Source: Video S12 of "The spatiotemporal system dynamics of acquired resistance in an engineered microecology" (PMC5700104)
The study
The authors build a synthetic system of two non-motile Escherichia coli strains on rich LB agar and follow how they grow in space and time. The killer (NB003) constitutively makes the diffusible signal AHL. The prey (DZ10) carries a circuit in which AHL bound to LuxR switches on lysis protein E; arabinose and IPTG induce LuxR.

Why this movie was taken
It tests the robustness of the system with a changed layout. Prey was spread evenly over the plate and more than one killer spot was dotted on it (two round spots in the last frame), instead of a single central spot. Arabinose and IPTG were not added. A flatbed scanner at 37 °C took one image per hour; the printed clock runs from 0 to 100 hr. These are ordinary colour scans, not fluorescence. The plate is probably the standard 8.5 cm dish; no scale bar. Some videos in the paper add a red overlay marking the local rate of brightness change; whether this one does is not stated, but red may be this overlay. The coloured strips at the edges are unexplained.

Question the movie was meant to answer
How does the spread prey population change over time and across the plate when there is more than one killer spot?

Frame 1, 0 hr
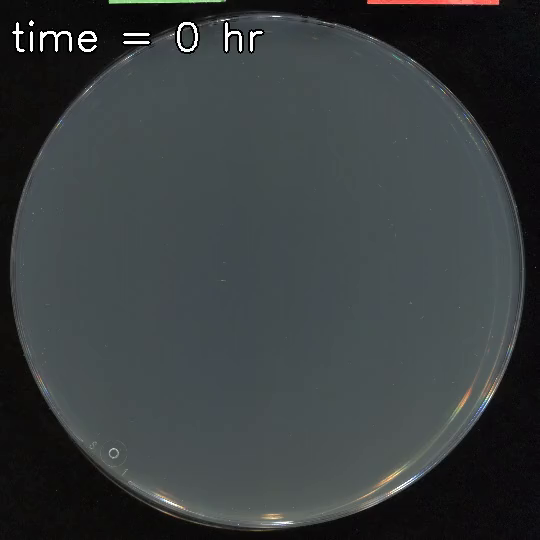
Two non-motile E. coli strains share this rich agar, so each cell's descendants stay roughly where it was placed and the main thing that travels between the strains is a small molecule. The killer makes AHL constitutively, and AHL crosses membranes and diffuses through the gel. In prey cells it binds LuxR, and the complex switches on lysis protein E, which in other work blocks cell-wall synthesis so that growing cells burst. Killing therefore needs enough AHL, enough LuxR and, probably, prey that are still growing. Without arabinose and IPTG, LuxR should come only from leaky expression, so the prey may respond weakly or late. The strains also compete for the same nutrients, which could thin the prey near a killer spot without any lysis. With several killer spots, the test is whether each shapes the prey around it independently or their AHL fields overlap and add up.

At 0 hr neither population is dense enough to scatter light: the agar looks uniformly clear, with no prey lawn and no visible killer spots, even in the close-up. The inoculated cells are presumably in lag or their first divisions, and AHL, invisible in these scans, should still be scarce. This bare agar is the baseline against which growth will show as brightening.

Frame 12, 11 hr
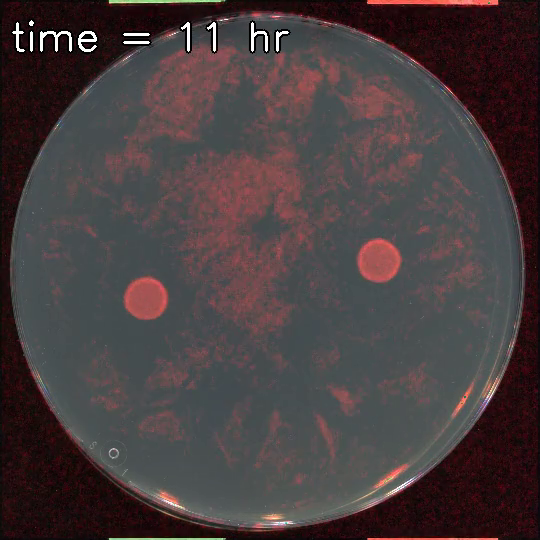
The killer cells reach visible density first, and the prey lawn follows a few hours later. Taking the overlay as the local rate of brightening, both killer spots emerge faintly at 6-7 hr, fill in by 9 hr and are still thickening at 11 hr, most strongly at their rims, where cells probably get more nutrients from outside. Their outlines stay fixed, as expected of non-motile cells. The head start probably reflects denser inoculation.

Prey growth is barely detectable at 9 hr, then registers in streaked patches across much of the plate by 11 hr. The streaks probably record uneven spreading, with denser areas crossing the detection threshold sooner.

Little prey growth registers right beside either spot, but similar gaps occur far from both, so this is not yet evidence of killing. AHL should now be spreading outward, and early lysis, nutrient competition or sparse seeding could each explain those gaps. No established prey has visibly been lost.

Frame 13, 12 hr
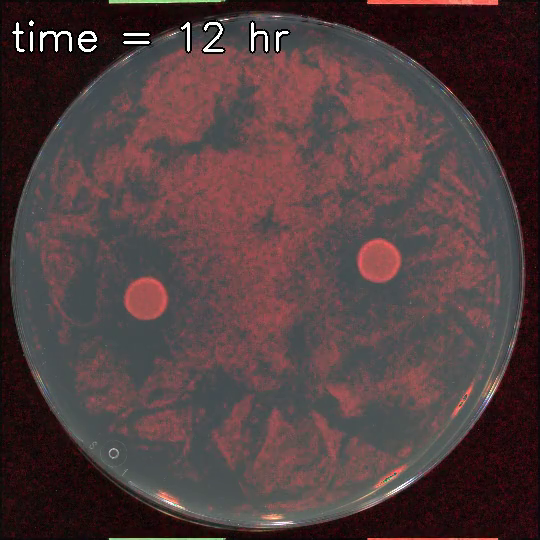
The prey lawn is now growing fast enough to register over most of the plate, including the middle ground between the two killer spots. Patches that were separate at 11 hr have merged, and the small gap near the plate centre has shrunk. Because these cells cannot swim, the filling-in is probably local division: an hour at 37 °C on rich agar may allow a couple of doublings, enough to lift sparsely seeded areas past detection.

Prey beside both killer spots still lag, leaving an irregular margin of little registered growth around each, while many distant gaps close. That makes a killer effect more plausible, through AHL-triggered lysis on leaky LuxR or nutrient depletion by the dense spots. Other gaps persist far from either spot, however, so uneven seeding remains possible. Growth midway between them gives no sign yet of combined suppression.

The killers keep thickening within unchanged outlines, their rims still strongest.

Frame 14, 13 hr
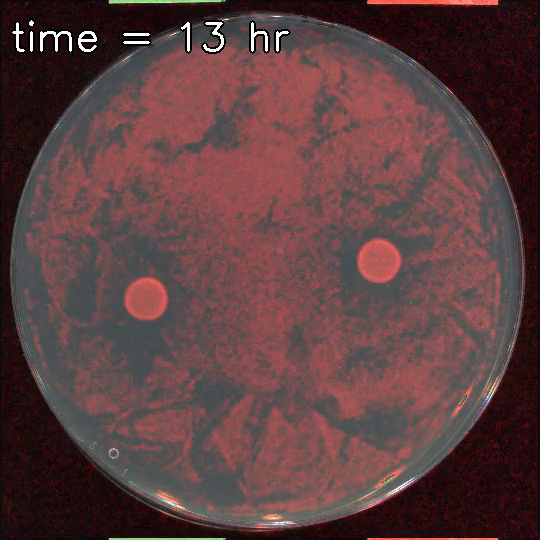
The prey lawn is closing by local growth, and this now includes much of the ground near the killers. Large unfilled areas between the right-hand killer and the plate edge have broken up into small remnants within an hour, as expected if sparsely seeded prey are only a division or two behind their neighbours. The remaining distant gaps keep roughly their earlier shapes as they shrink, which supports uneven spreading as their cause.

Prey close to the killers are still slower. The margin around the right-hand spot has narrowed as weak growth registers nearer to it, while the left-hand spot keeps a broader, irregular one. Much of the earlier margin was therefore delayed growth rather than cleared prey. What remains could reflect nutrient drawdown, or lysis offsetting division, since the overlay would report net change only. Prey midway between the spots keep growing, so any AHL there is not yet stopping them.

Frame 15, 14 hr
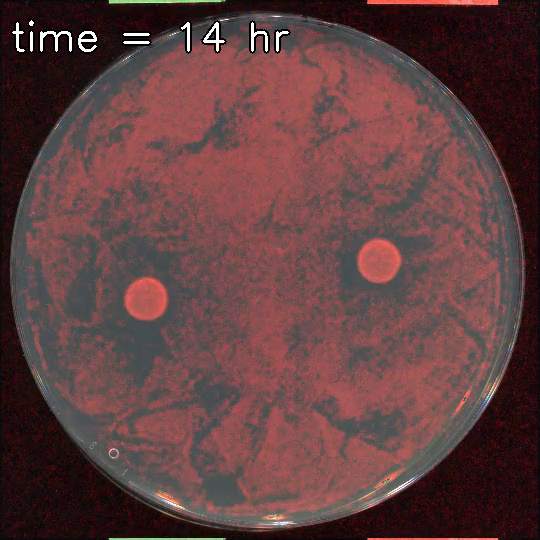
The prey lawn is still growing over most of the plate, but its spread into new ground has slowed: this hour changes the map far less than the one before. Sparse prey keep catching up by local division, so the large gap below the right-hand killer shrinks and breaks up at its edges. Elsewhere, small unregistered flecks now pepper ground that was filling at 13 hr. These could be the first patches to slow as nutrients run down, but they are close to the overlay's detection limit.

Beside the killers, the lag is holding. Weak prey growth has filled in around the right-hand spot, leaving a tighter, better-defined margin, while the left-hand margin stays broad and irregular, probably partly because of thin seeding. A persistent margin hugging a spot fits a local killer effect better than chance gaps, but AHL-driven lysis and nutrient drawdown remain inseparable. Prey between the spots still grow, without a shared zone of suppression.

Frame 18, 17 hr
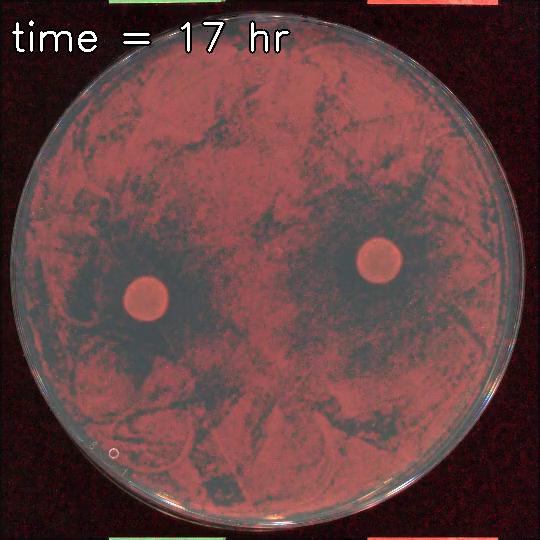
Prey around both killers are now slowing sharply, and the effect spreads outward. Prey that were registering growth near the spots at 14 hr drop out progressively, most clearly by 17 hr, so the zone of unregistered growth widens from roughly 7-10 to 11-12 mm from each killer's centre (assuming a standard dish). Gaps far from the spots mostly keep their shapes, so uneven seeding cannot explain this expansion. AHL building up until leaky LuxR suffices to trigger lysis fits well, but nutrient drawdown by the dense killers could spread at a similar pace. Prey density near the spots has not fallen: it still creeps up, at less than half the pace of the distant lawn, so any lysis is holding growth back rather than clearing cells.

A band of prey midway between the spots still grows, so the two zones remain separate. Much of the distant lawn also thickens, weakening my 14 hr suggestion that flecks there marked nutrient exhaustion.

The killers' interiors are slowing while their rims stay more active, probably because crowded central cells run short of nutrients first.

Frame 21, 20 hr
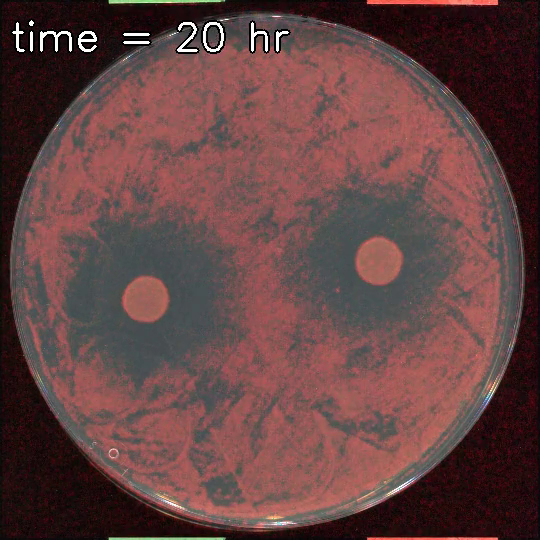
The killers' influence is consolidating into two compact, nearly round zones. Scattered prey that were still brightening near each spot drop out, and prey within several millimetres of the killers now gain density at only about a quarter of the distant lawn's pace. The rounder outline, centred on each spot, fits a diffusing influence better than seeding pattern. AHL could cover that distance in this time, but nutrient drawdown could too, and prey density near the spots creeps up rather than falls.

The left zone enlarges, to roughly 14 mm from the killer's centre, but the right one mainly sharpens, and some prey in its outer fringe resume growth. My 17 hr picture of steady outward spread was therefore too simple for the right-hand side; some of that early fringe was temporary slowing or near-threshold growth. A first pinpoint of growth also appears inside the right-hand zone at about 19 hr and stays in place, perhaps a colony escaping suppression.

Prey midway between the spots still grow, so any overlapping AHL has not stopped them. The distant upper lawn becomes speckled with stalled patches, probably early nutrient limitation. The killers' interiors keep slowing, while a thin active rim widens the spots very slightly.

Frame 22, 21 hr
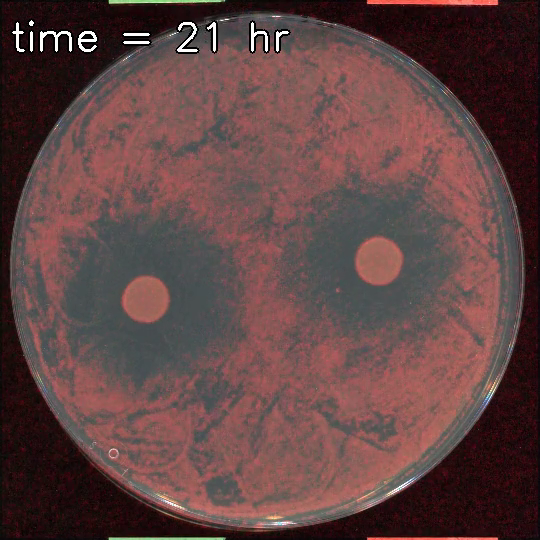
Prey across much of the plate are now slowing together, most obviously in the upper and central lawn, where registered growth thins in an hour and the stalled speckles spread. That reach, far from either killer, fits a lawn nearing the limits of its nutrients better than AHL arriving everywhere at once. The old seeding gaps keep their shapes, so the new slowing is mostly in prey that had been growing well.

The killers' zones change less. Their inner edges creep toward each other and the band of growing prey between them thins and narrows slightly, while the outer edges barely move. A weakly growing patch also appears in the lawn just above this band. Overlapping AHL fields or shared nutrient drawdown could slow prey there first, but the general slowdown makes this hard to judge, and the two zones remain separate.

The killers' rims stay active around slower interiors. Prey growth has slowed, but no loss of established prey is evident.

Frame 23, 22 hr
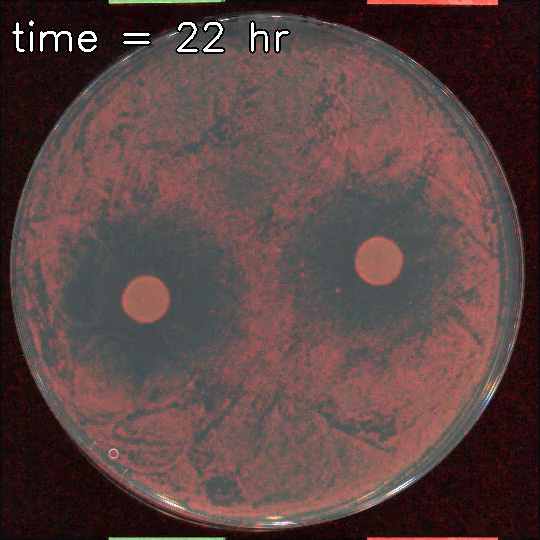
The prey lawn keeps running out of growth, but unevenly. The upper and central lawn slows most, and the weakly growing patch above the midline band widens and blends into the speckled lawn above it. Prey toward the lower and right-hand plate edge still thicken strongly. That pattern fits local nutrient exhaustion, probably starting where the lawn grew densest.

The patch's position also weakens my 21 hr suggestion that overlapping killer effects slow it. Prey directly between the spots, where AHL from both should be higher, still grow in a thinner but continuous band, while prey farther from both slow more.

The left zone barely expands. The right one's edge reads about 2 mm farther out, though the lawn fading around it exaggerates this. Both borders become more ragged, and faint growth registers along parts of the lower fringes, perhaps late growth by sparse prey. The killers' rims stay active. Net prey growth is fading, but nothing yet shows established prey being lost.

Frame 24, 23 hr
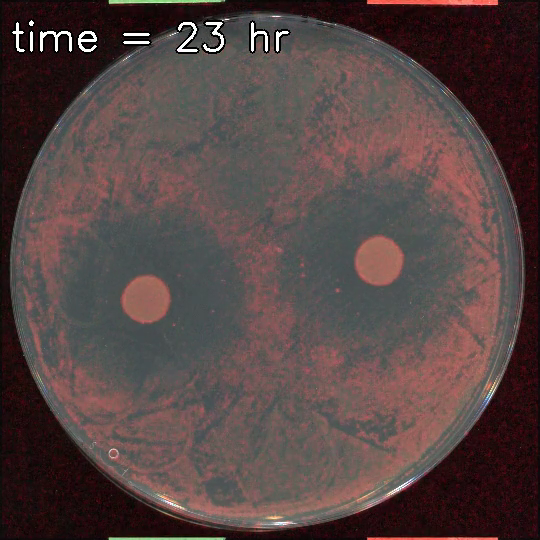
The prey are now stopping in two different ways. Across the upper and central lawn, and increasingly the lower middle, net growth winds down, a slowing under way since about 20 hr that the overlay, which averages over several hours, now shows clearly. Where the overlay fades, this stalled lawn looks paler than the killers' zones and has gained more than twice their density, suggesting that these prey stopped dense, probably as nutrients ran out, while prey near the killers stopped sparse.

The prey still thickening include those between the spots, now about as dense as the distant lawn, those along much of the zone borders, and those toward the right-hand plate edge. If the killers had simply drained nutrients, bordering prey should have slowed early. Their persistence instead favours AHL-driven lysis on leaky LuxR holding prey density low, leaving food for the borders, though later or sparser growth there could look similar.

A few pinpoints brighten inside both zones; the clearest, beside the right-hand killer, has held its place since about 19 hr. They could be colonies of prey escaping lysis, for example mutants. The killers' rims stay active, and no established prey is lost.

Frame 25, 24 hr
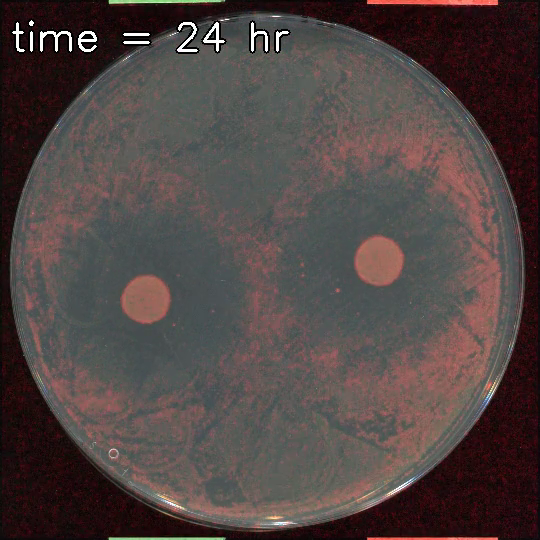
The prey lawn is moving into growth arrest from its far parts inward. The lower middle, still patchily thickening at 23 hr, now registers little growth and looks paler than the killers' zones. The upper lawn fades further, and parts of the lower right near the plate edge begin to stop. Much of the remaining growth forms broken arcs around the zones and the thinning band between them, which fits nutrients lasting longest beside sparse prey. That again favours lysis over simple nutrient drawdown by the killers, without proving it.

The arcs also lose ground on the zone side: scattered prey along the right zone's lower fringe drop out, perhaps as AHL there reaches an effective level, or because slow growth has simply ended. The zones remain separate.

Several pinpoints in the right zone persist in place, strengthening the case for surviving prey colonies, while some in the left fade. The killers' rims stay active, and established prey show no clear loss.

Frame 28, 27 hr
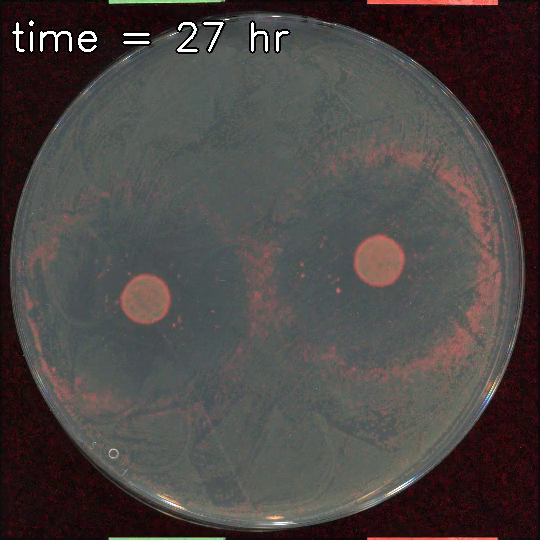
Growth arrest now closes in on the zones from outside, leaving the last growing prey in narrow arcs along their borders. Prey below the right-hand killer stop in sequence from the plate edge inward, while the arc's zone-side border moves much less. The upper lawn is almost silent. This order fits nutrients running out first under dense lawn and lasting longest beside sparse prey, which may also receive nutrients diffusing out of the zones. The midline band shortens and thins but still grows, so the two zones remain distinct.

Pinpoints persist and multiply inside both zones, several very near the killers. Their growth, with the killers' still-active rims, shows that usable nutrients remain there, favouring AHL-triggered lysis over starvation. They could be lysis-resistant prey or stray killer cells. The left-hand pinpoints I described as fading at 24 hr were probably just near the detection limit.

The stalled lawn stays paler than the zones, with no clear loss of established prey.

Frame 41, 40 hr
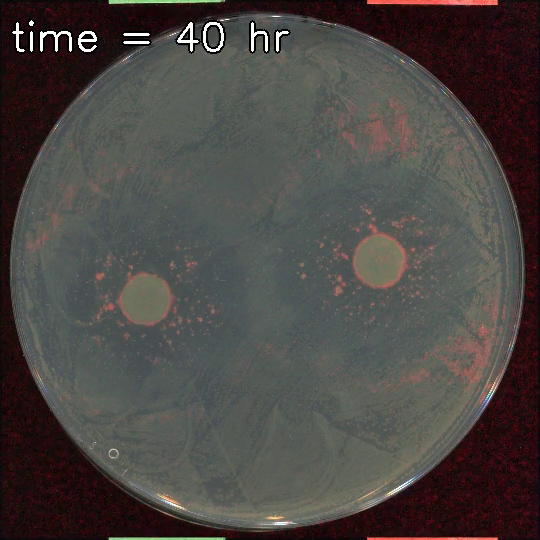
The arrested lawn now loses some density in a travelling wave, while colonies multiply around both killers. From 28-31 hr prey above and below the midline, about 25 mm from the killers, begin to dim. The dimming sweeps around outside the zones to the right-hand plate edge by about 40 hr, removing roughly a tenth of the lawn's accumulated brightness; the overlay marks this loss too, because it registers change in either direction. Partial lysis as AHL arrives, autolysis of starved cells, or altered cell or surface optics could explain it. A prey-only plate in this study (Video S5) dims similarly only after about 60 hr, so killers may hasten the change but are not required for it.

Prey at the borders and between the spots stop thickening by about 34-37 hr. The midline prey, growing longest, end as the densest background prey, keeping two zones rather than one.

Inside, pinpoints become about a hundred colonies within a centimetre or so of each killer. Food must remain there, which strengthens the case for lysis over starvation. Lysis-resistant prey fit well; stray killer cells are not needed, since killer-free plates with inducers (Videos S2 and S3) grow similar colonies. The killers' interiors go quiet, but their rims widen the spots to about 8.5 mm across.

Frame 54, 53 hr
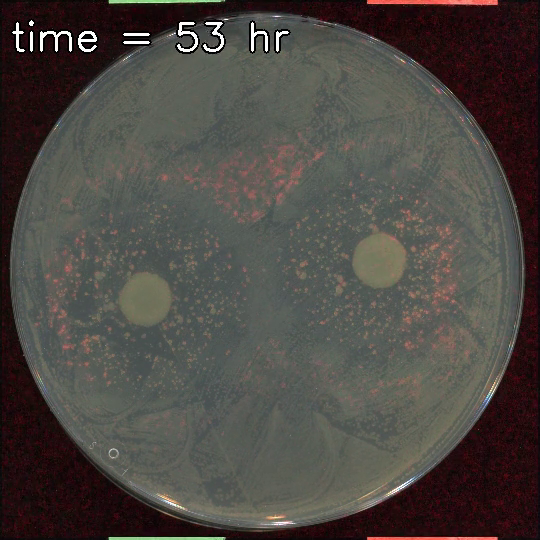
The surviving colonies go through a wave of growth that moves outward from each killer, while the killers themselves come to rest. Colonies nearest the spots grow most around 44 hr; by 50-53 hr these have largely stopped, and growth lies mainly along the zones' outer sides, where new colonies have appeared. Nearly three hundred now dot each zone, each staying in place. Inner colonies probably exhaust local food, while outer ones start later, perhaps because AHL took longer to kill their sensitive neighbours. This late, ordered emergence again favours lysis-resistant prey over stray killers, which should have grown early.

The killers' rims fade by about 49 hr, so their spots now barely widen.

Prey along the zone borders thicken slightly from about 44 hr in fronts that converge on the midline band by 49 hr. Unlike the dimming wave, these are gains. The midline prey had lost a little density by 46 hr and now recover it. The lawn above then brightens, in the same ground that dimmed first, near 30 hr. Regrowth on leftovers or on contents of dead cells could explain that order; in starved E. coli, survivors do recycle dead cells (PMC5296608). The midline strip remains dense, so the zones have not merged.

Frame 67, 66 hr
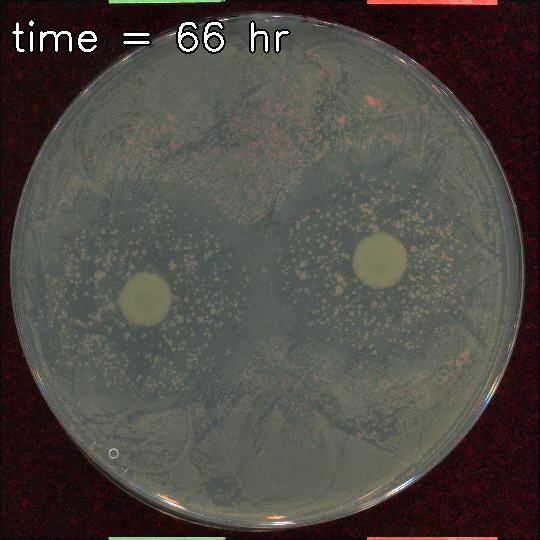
The colonies inside both zones finish their growth wave, and late growth shifts to the lawn beyond them. The outermost colonies weaken from about 55 hr and are mostly quiet by 62 hr, leaving hundreds fixed in place, probably because local food is spent. The killers change little, thickening slowly without widening much.

Above the midline, the brightening spreads outward and thins while the lawn turns from smooth to finely granular; a similar, weaker change occurs below. The prey there gain lasting density, more than recovering what the earlier dimming removed, and the grains stay put. They are probably tiny secondary colonies of lysis-resistant or starvation-adapted prey feeding on leftovers or dead neighbours. Regrowth starts where dimming started, which fits such recycling, though AHL selection or residual nutrients could also set the order.

The smooth zone borders hold steady, but the midline prey fade by about a tenth of their density. That could be slow lysis where AHL arrives from both sides, or the decay of starved cells. They still stand denser than the ground inside the zones, so the two zones remain distinguishable.

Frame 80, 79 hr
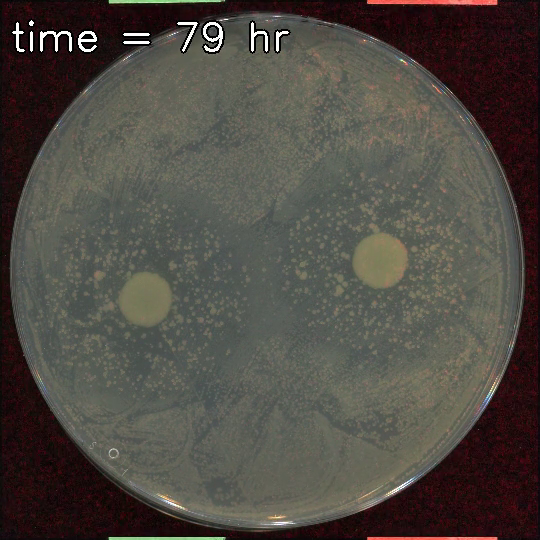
The prey lawn is completing its late regrowth as tiny colonies. Above the midline, registered brightening fades by about 72 hr and persists mainly toward the upper right plate edge, while grains now cover nearly all the upper lawn and have become more distinct in the lower lawn. They stay put, which supports local secondary growth, probably by resistant or starvation-adapted prey using leftovers or dead neighbours.

Both killers, which had been thickening only slowly, change a little faster. The right-hand one brightens in patches across its interior from 70 hr, peaks near 72-73 hr and quiets to its rim by 77 hr; the left follows more weakly at 73-76 hr. Neither widens. A few large colonies beside each killer brighten too. Because colour shifts along with brightness, this may be altered colony texture, drying or pigment rather than added cells, though starved cells recycling waste or dead neighbours could also thicken the spots.

The midline strip and smooth zone borders persist and hold their density, so the two zones remain separate, with no new prey loss.

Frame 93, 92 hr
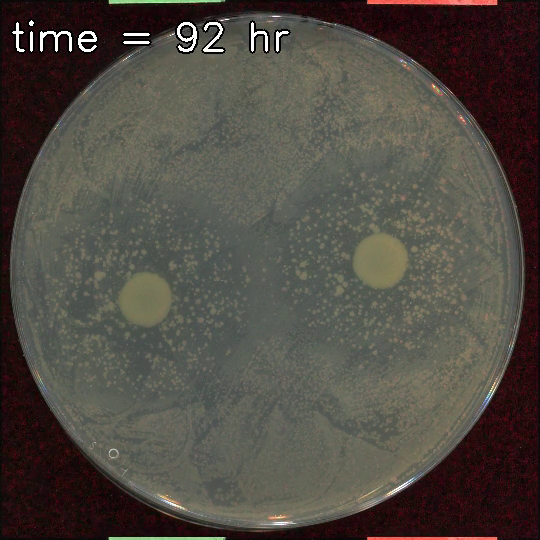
The plate is settling into a near-stationary state, with nearly all net growth finished. The last brightening comes from tiny colonies in the right-hand lawn, toward the upper and lower plate edge, and from scattered colonies on the outer side of the right zone. It weakens unevenly and is sparse by 92 hr. These are probably late-starting colonies finishing leftover nutrients, though slow drying near the edge could add to the signal.

The right-hand killer's rim goes quiet by 81 hr and both spots keep their size, but both interiors dim slightly between about 79 and 88 hr, giving back part of the brightening seen near 72 hr. That looks more like a passing change in the dense colony than renewed growth; some death of starved killers is possible.

Hundreds of colonies remain in place without refilling the ground between them. Spent nutrients probably hold both survivors and any sensitive prey in arrest, so the pattern may no longer need active killing. The midline strip persists at steady density, leaving two adjoining zones, one around each killer, and established prey show no clear new loss.

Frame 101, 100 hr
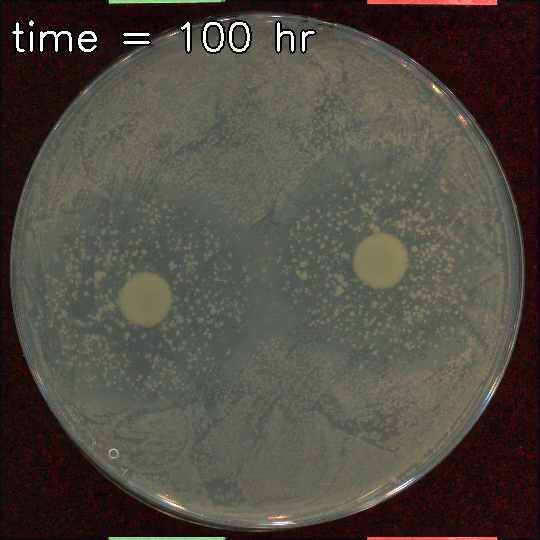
The plate has reached a near-stationary end state. Weak growth still registers in a few late colonies on the outer side of the right zone and in the lawn near the right-hand plate edge, but it dwindles further. Killer spots, surviving colonies and lawn otherwise hold their size and place. Non-motile cells with little left to eat would preserve the pattern this way, though cells may still be dying or turning over without changing how much light they scatter.

The final layout answers the question: each killer leaves its own zone of thin prey dotted with colonies, and the smooth prey strip between them survives with most of its density, so two AHL sources did not merge their zones into one. The study's prey-only plate (Video S5) forms no such zones, which ties them to the killers. Suppression without added inducers fits lysis through leaky LuxR expression. Most of it worked by stopping prey while sparse. The established lawn did lose about a tenth of its brightness in places between about 28 and 46 hr, but it was never cleared and later regrew. Whether the colonies are truly lysis-resistant prey remains untested here.

